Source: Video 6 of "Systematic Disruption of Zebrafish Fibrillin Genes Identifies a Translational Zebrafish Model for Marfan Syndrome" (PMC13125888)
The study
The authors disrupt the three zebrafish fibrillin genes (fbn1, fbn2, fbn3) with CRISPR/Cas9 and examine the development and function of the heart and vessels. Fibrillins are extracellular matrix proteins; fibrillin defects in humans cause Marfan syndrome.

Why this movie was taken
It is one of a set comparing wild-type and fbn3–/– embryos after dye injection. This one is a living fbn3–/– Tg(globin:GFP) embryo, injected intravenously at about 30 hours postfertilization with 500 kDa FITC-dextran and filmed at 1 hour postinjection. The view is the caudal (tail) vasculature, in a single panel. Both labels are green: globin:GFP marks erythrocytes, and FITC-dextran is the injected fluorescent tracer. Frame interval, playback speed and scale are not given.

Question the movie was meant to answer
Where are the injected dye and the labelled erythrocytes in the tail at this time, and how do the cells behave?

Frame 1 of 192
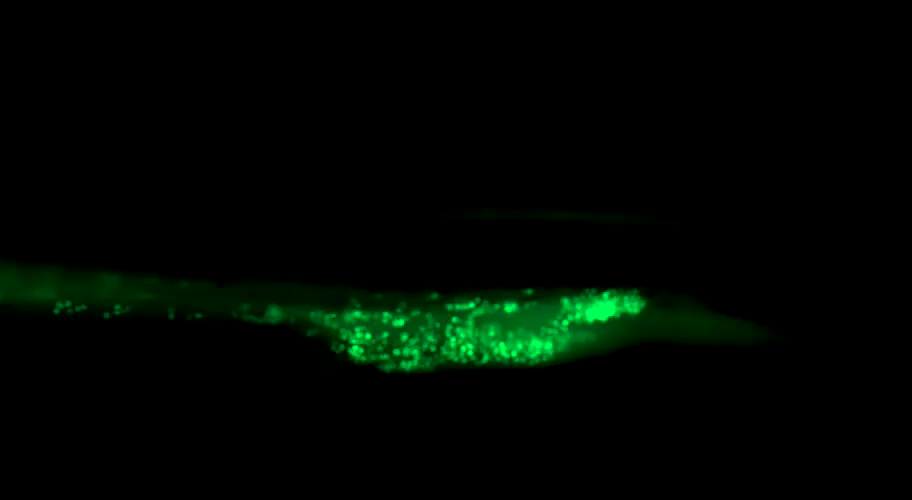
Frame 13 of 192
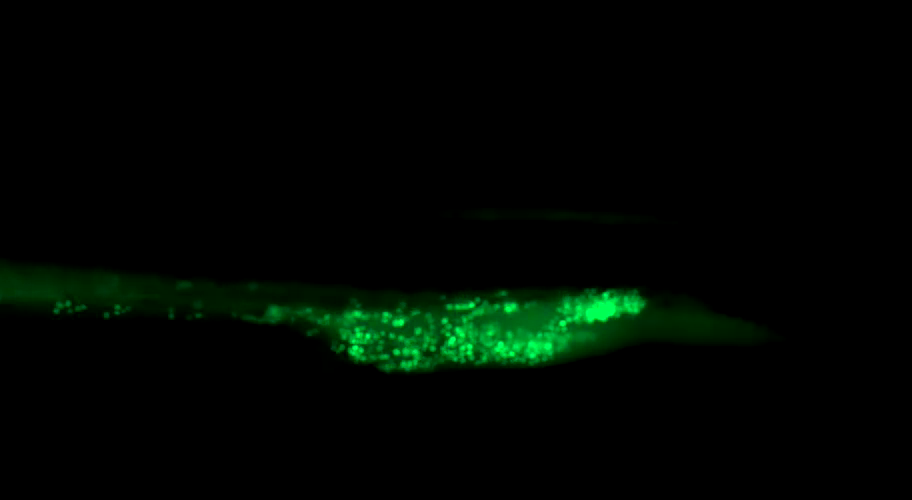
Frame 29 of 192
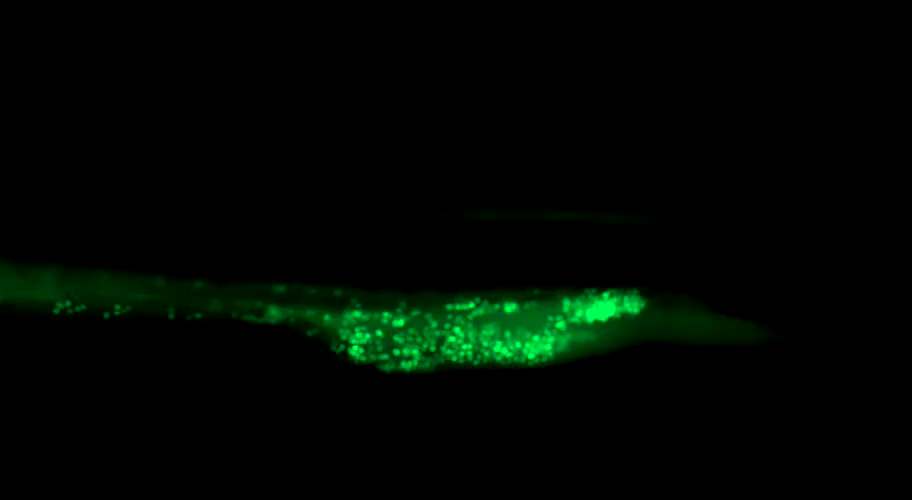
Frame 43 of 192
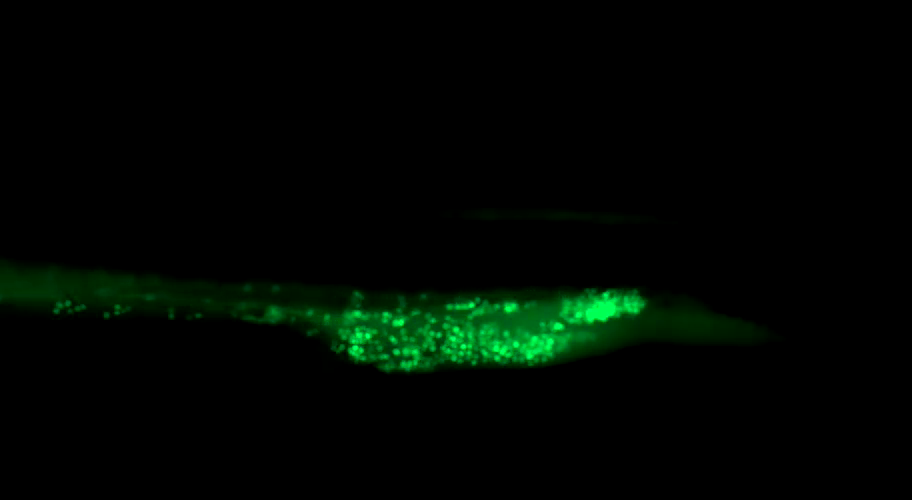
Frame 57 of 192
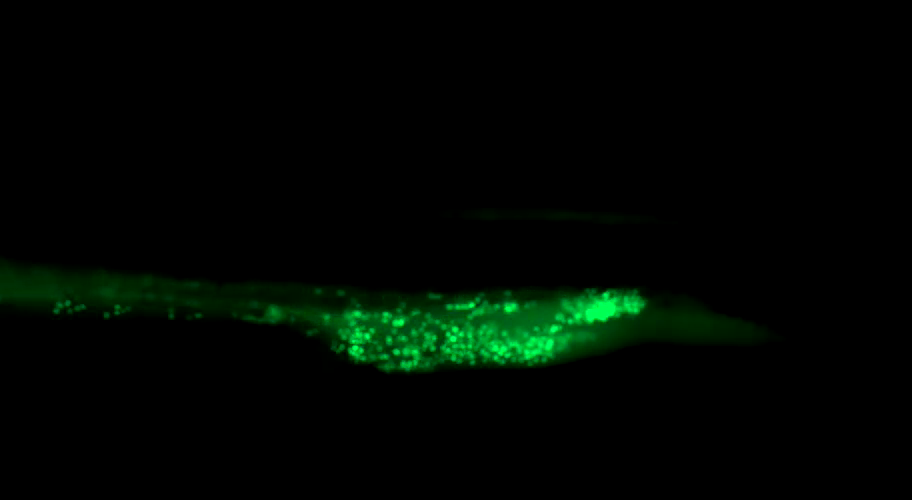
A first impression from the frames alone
The working artery-to-vein turn lies short of the densest blood, as if the end of the loop has been cut off or never opened. Seen: arterial cells turn ventrally at the trunk-side border of the dense mass (around frames 78, 130 and 154). None visibly enters the mass, which keeps its outline from first to last frame. Known: in the young zebrafish tail the turning point of the caudal loop shifts toward the tip as more vessel becomes perfused. Inference: the mass may be an older or future end of the loop packed with erythrocytes, with blood now crossing by a more proximal shortcut. Clotting or stasis of the distal loop, or delayed opening of it, would both give this pattern. Extravasated blood beyond the bend is the main alternative.

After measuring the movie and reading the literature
Tail blood turns before a stationary clump
In one day-old fbn3 mutant fish, tail blood turns back just before a motionless clump of red cells, but in the one normal fish filmed at the same time it turns back even earlier, so the short loop is most likely ordinary growth of the tail circulation; why the clump sits there is untested.

Untested first: whether the mass was ever perfused, lies in a lumen, or is clotted. There is no vessel marker or earlier film, and each genotype is one embryo.

What is there. In this fbn3-/- embryo blood runs down the caudal artery, bends ventrally at x about 555-580 and returns through the dilated sinus. Seventeen arterial pulses are counted at x 550, and none is detected in any of 11 row bands at x 584 or beyond. The bright mass at x 585-645 keeps its outline (IoU 0.975), and 89% of its resolvable peaks stay in place over 180 frames, against 15% at the bend. Its core is clipped, so stillness is shown for the rim only. Cells in the trunk-side sinus and dorsal row are equally still (87% and 90%), so the mass is the densest of several stationary pockets.

What it means. The first reader proposed a loop end cut off or not yet opened, and named the same turning point plus mass in wild type as a refutation. Half of that is met. In the wild type at 1 hpi, 5-7 arterial transients are counted at x 320-460 and 0 at x 490-540; streaks turn near x 474, while dye-filled vessel continues to about x 640 with slow drainage from about x 535-540. The wild-type loop is thus shorter than the mutant's. Reducing the mutant's motion contrast tenfold leaves its end point unchanged, so weak contrast alone does not explain this, though a compression edge lies at x 480. At 20 hpi motion reaches farther towards the tip in both genotypes.

Published development fits: many artery-vein links at 28-32 hpf, cranial ones closing first as caudal lumens open (PMC10706262), and perfused area growing from 30 hpf (PMC6026200). 'Not yet opened' is supported as ordinary stage; 'cut off' is not.

Against this reading: no packed mass was identified in wild type, in the movie or in Fig 4B at 1 or 4 hpi, and the mutant's motion at 20 hpi ends nearer the trunk than wild type's. Leakage of red cells, which the authors report in the tail, remains the main alternative for the mass. Fig 4B shows the mass at 1 hpi and no comparable clump at 4 hpi, which suggests it is temporary if the embryo is the same. Red cells held in an abnormal plexus, or turning back early, are known in other mutants.

Verdict: the pattern is real; the turn is most likely normal stage; the mass is unexplained in one embryo. Low interest.

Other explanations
1. Extravasated erythrocytes beyond the bend (about 15%). For: authors report erythrocyte leakage and accumulation in the tail, and dye haze lies just distal. Against: compact, sharply bounded, aligned with the artery. Not excluded.
2. Mutant-specific stasis or clot closing a previously open loop (about 7%). For: dense, immobile, 0 of 17 arterial pulses detected entering, no WT mass identified. Against: WT loop is shorter; no comparable clump at 4 hpi; equally static cells elsewhere. Clot not tested.
3. Mutation-caused delay in opening the distal loop (about 5%). For: mutant motion ends at x about 672 v 740-750 in WT at 20 hpi. Against: at 1 hpi the mutant is ahead of WT. Framing and n = 1 forbid a ranking.
4. Artefact of saturation or compression (about 3% for the turn). It does limit the mass core; the unclipped rim and the cell tracks agree with each other.

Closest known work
Nearest: PMC10706262 (opened). Same: proximal artery-vein links at 28-32 hpf with caudal lumens opening later; after EphrinB2/EphB4 inhibition a lumenised but unperfused distal plexus. Differs: no fibrillin mutant. Left as new: only a packed static red-cell mass beyond the turn in one fbn3-/- embryo, cause unknown.
PMC6026200 (opened): perfused and non-perfused plexus areas mapped; perfused area grows from 30 hpf. Static mass not described in passages read.
PMC8564058 (opened): atxb mutants, sac-like plexus, blood cells returning to the vein without reaching the tail at 36 hpf. Different gene.
PMC8175082 (opened): ccm2 mosaics, dilated plexus retaining erythrocytes, 2 dpf.
PMC7653363 (opened): slc39a5 loss, globin-labelled red cells accumulate in the plexus.
PMC8594921 (opened): smarca5 red-cell clots in the plexus from about 40 hpf.
Earlier pfd fibrillin papers were not found by search and not checked.

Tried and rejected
Block-matching flow locked to zero in dense or low-contrast areas and failed in WT; used only for arterial direction in the main movie. Left part of the main artery kymograph (x below 240) jumped onto the vein and was ignored. SD in the mass core discarded because of clipping. A WT search for static granules found 18-19 at the strictest threshold but cannot tell cells from dye texture, so it is not counted as a repeat. Fixed-lane vein counts in WT miss the slow distal cell visible in the kymograph (0 at x 520 and 540, 1 at 530), so they do not bound venous flow. Anatomical fractions read by eye from Fig 4B (about 0.25 WT, 0.45 mutant of the yolk-end-to-tip distance) are approximate.

